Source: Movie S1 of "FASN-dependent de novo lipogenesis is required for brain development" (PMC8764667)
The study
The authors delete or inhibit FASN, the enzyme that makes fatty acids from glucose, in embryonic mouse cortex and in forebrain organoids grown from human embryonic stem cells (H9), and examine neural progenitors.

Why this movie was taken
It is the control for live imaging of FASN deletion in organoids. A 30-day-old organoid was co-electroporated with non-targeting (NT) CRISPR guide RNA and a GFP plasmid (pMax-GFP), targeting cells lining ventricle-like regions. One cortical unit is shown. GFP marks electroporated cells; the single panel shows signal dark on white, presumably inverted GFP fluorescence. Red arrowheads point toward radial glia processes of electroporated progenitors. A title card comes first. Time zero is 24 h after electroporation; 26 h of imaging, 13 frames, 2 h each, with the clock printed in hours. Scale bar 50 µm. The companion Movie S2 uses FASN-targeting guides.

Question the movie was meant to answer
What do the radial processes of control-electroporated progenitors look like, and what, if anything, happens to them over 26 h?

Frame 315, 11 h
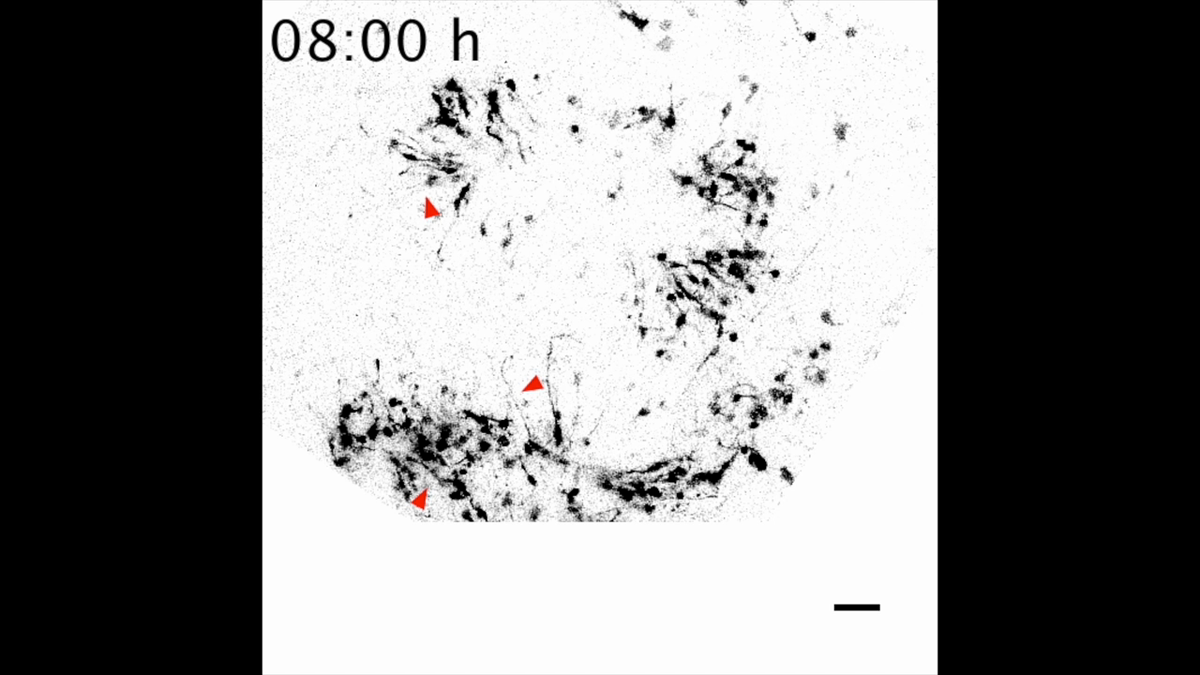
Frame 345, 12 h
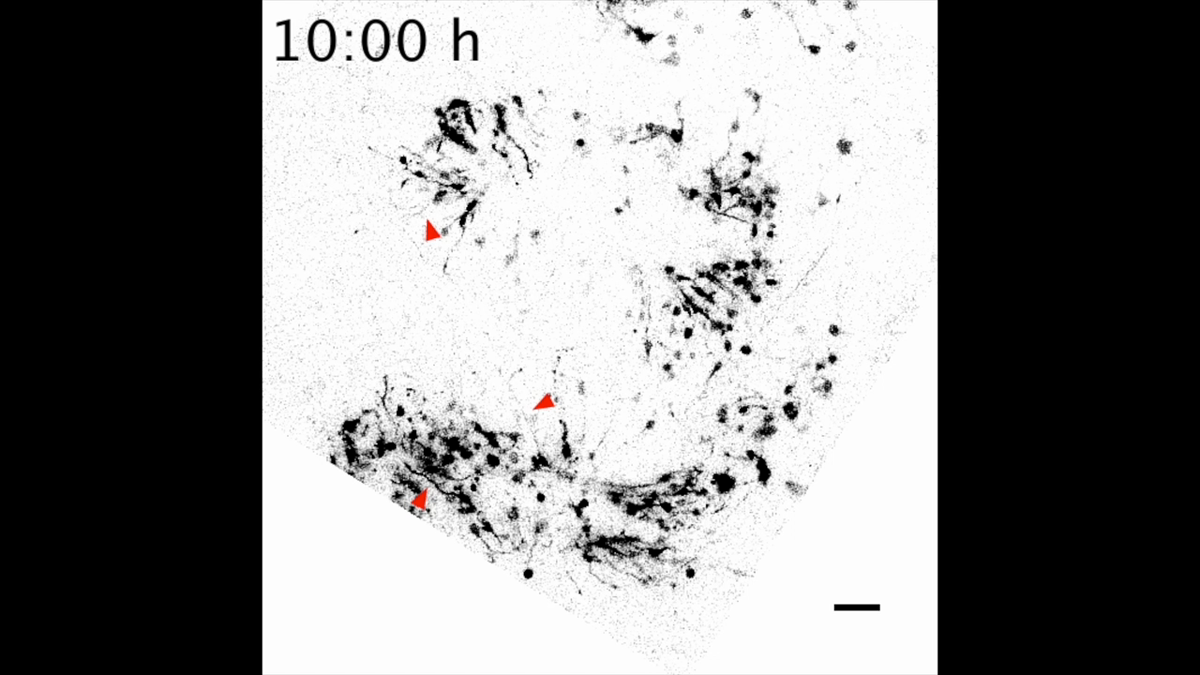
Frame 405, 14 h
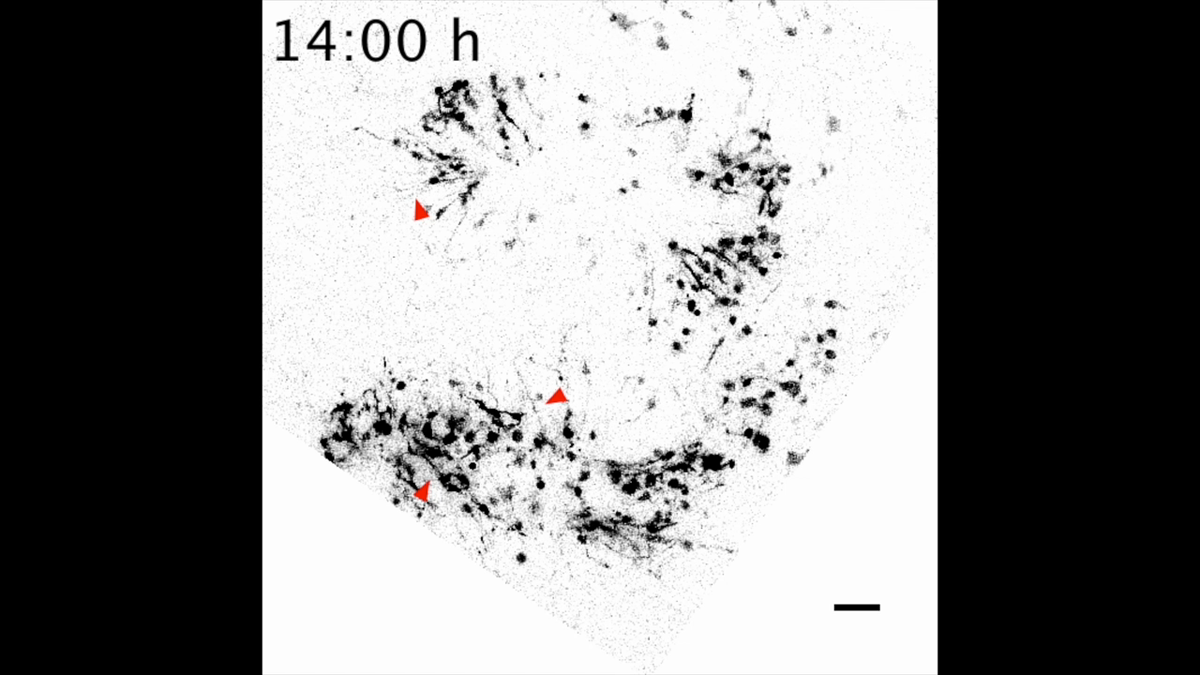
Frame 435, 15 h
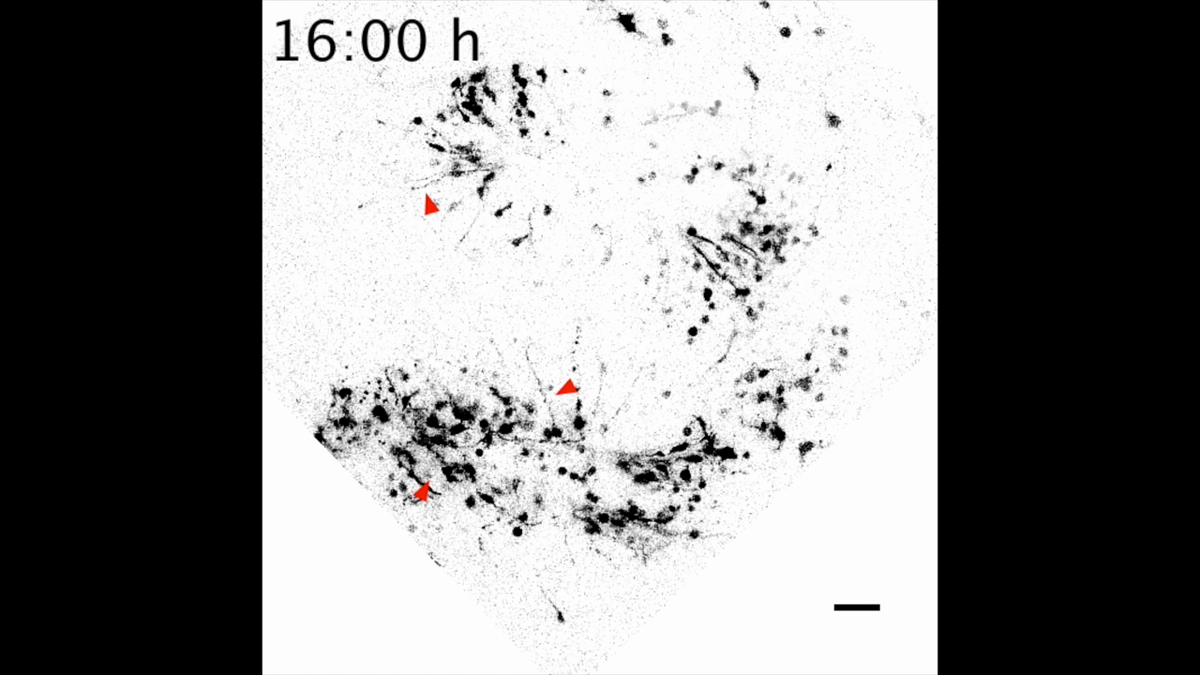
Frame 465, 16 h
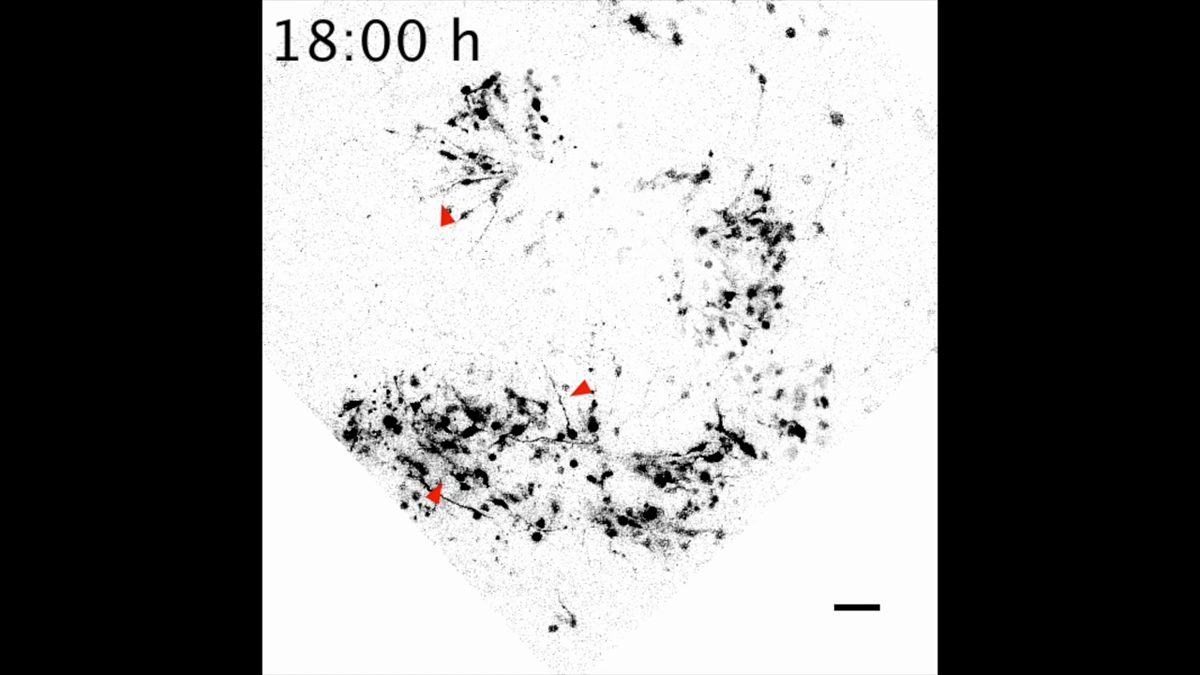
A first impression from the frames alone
A control process breaks up along its shaft while its distal tip stays put and its neighbour keeps its fibre. Seen: the process is continuous for about 100 µm at 08:00. At 10:00 it is a basal stub, a gap and beads along the old path, with the sideways tip still in place. The beads then become sparser, the stub also breaks up, and the soma is round by 24:00 and stays so at 26:00. A fibre a few tens of µm away stays traceable. Known: retraction usually shortens a process from its tip, whereas local cytoskeletal failure produces beading along the shaft, as in degenerating axons. Inference: this could be cell-autonomous fragmentation of a radial process, a failure mode available to cells with intact FASN. If so, FASN loss might raise the frequency of a stress response that controls also show. Membrane too thin to detect may still join the beads.

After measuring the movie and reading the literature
A control progenitor's fibre breaks into standing beads
In a control human brain organoid, one of five progenitor fibres followed did not shorten from its end but turned into a row of beads that stayed in place for up to 16 hours while its cell body became round.

What could not be tested comes first: the movie has no death marker, membrane label or z-stack, so why the fibre beads, and whether it is truly severed, is unknown. The idea that FASN loss makes this event more frequent could not be tested either.

Radial glia carry a long thin process, and the paper asks whether deleting FASN makes these collapse. This is the control movie. One of five isolated control fibres that I followed turned into beads in place; two were kept to 26 h and two faded from view without clear standing beads.

For that one fibre the observation is sound. It is continuous at 6 and 8 h, with 96-100% of its path above background. At 10 h a gap and dots appear on the old path, and variation along it doubles from 0.37 to 0.77, reaching about 1.0 from 18 h. The main dots stay near 40, 60 and 82 µm from the cell body. The tip is held for about ten hours and then fades. The cell body rounds by 14 h, earlier than first reported.

Several results weaken the account. The 4 h image makes the same fibre almost vanish and return. The fraction above background falls unevenly. The neighbour scores only 0.28 at 24 h and 0.35-0.60 before 14 h, although it is seen by eye again at 26 h. An arrowhead hides part of the path at 10-22 h. Still, the fibre is beaded in the unmasked 24 and 26 h images beside a sharp cell body. Thin links between beads may remain.

The likeliest cause is degeneration of a stressed or dying cell, an inference. The nearest known behaviour is in human radial glia, whose fibre thins to varicosities in mitosis and then thickens again. Here beads precede rounding and last up to 16 h without division, which argues against normal mitosis but not against arrested mitosis. Beading before cell death is known in axons.

In the FASN-guide movie, one of three marked fibres clearly beads, one fades toward a rounding cell body without beads, and one cannot be scored. The one traced S2 fibre showed no measured loss of continuity. Fig. S4E does show a FASN fibre as a bead row. The paper plots small control loss and near-total FASN loss, without describing how processes fail.

So one control fibre beads in place, a new case of a known kind. A failure mode shared with FASN-guide cells is possible but rests on one clear fibre per movie.

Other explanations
1. Mitotic thinning: human radial glia fibres thin to varicosities without shortening in mitosis, then re-expand (PMC5290330). For: fixed beads, retained length, round soma. Against: normal division is brief, whereas here beading lasts 16 h without division or re-thickening and precedes rounding by 4-6 h. Normal mitosis 5%; mitotic arrest or failed division 13%. Test needed, not possible here: DNA or phospho-histone label.
2. Focus, drift or links below detection: the 4 h image shows that a dim frame can fake loss (0.39, then 1.00 at 6 h), and the neighbour's score also fluctuates. Against as sole cause: beads become brighter than the former shaft beside a sharp soma. Sole cause about 7%. Thin bridges cannot be excluded, so 'beaded' is safer than 'broken'.
3. Arrowhead overlay: contributes at 10-22 h, cannot explain 24-26 h. About 1%.
4. Ordinary retraction in delamination: beads should move toward the soma, but they stay. About 4%.

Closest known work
Nearest: PMC5290330 (opened, text): human radial glia fibre in tissue and organoids thins to varicosities without shortening in mitosis. Same: beads on a fibre of retained length. Differs: transient and followed by re-thickening. Left as new: one control fibre whose beads stand for up to 16 h with a round, undividing soma.
PMC8764667 (source, opened): same movie; collapse under FASN guides and partial control loss plotted; a bead row shown for FASN in S4E but not described.
PMC4007408 (opened): zebrafish sensory axons bead hours before cell death; by 3 dpf 1 of 12 control axons was mildly beaded and 1 control cell had died. Same order (beads, then soma); different cell and cause; overt fragmentation did not precede soma changes there.
PMC7459116 (opened): detached mouse progenitors die by ABHD4-dependent anoikis; transfected cells round; no fibre beading found in the passages read.
PMC12757648 (opened): Mboat7 loss disorders radial fibres and raises apoptosis; no beading found in the passages read.
Not opened, search openings only: PMC7822038, PMC9974137, PMC7892903.

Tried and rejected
Nulls in checks were contaminated by neighbouring cells; a check replaces them (a check's thresholds are not used, its peak positions and soma shapes are).
Whole-field rounding: axis ratio below 1.4 in 0.29 to 0.40 of isolated objects in S1 and 0.21 to 0.50 in S2, noisy; the thin-signal fraction stayed flat in both (0.12 to 0.11; 0.10 to 0.12), though S2 visibly loses fibres, so it fails its own positive control.
S2 fibre traced like the target: fraction 0.93-1.00 throughout, so no loss of continuity was measured; CV 0.50 to 0.84. This does not support the by-eye reading, although its threshold (12-18) is low against local tissue signal.
The earlier statement that S2 fibres in general bead like the target was narrowed after a check. The second S1 site (right side of the top patch, elongated cells to round bodies) may be somata and is no longer counted as a repeat.
Ten literature searches, on titles and abstracts, found no direct precedent of lasting beading in radial glia; a precedent in full text or a closed paper may exist.

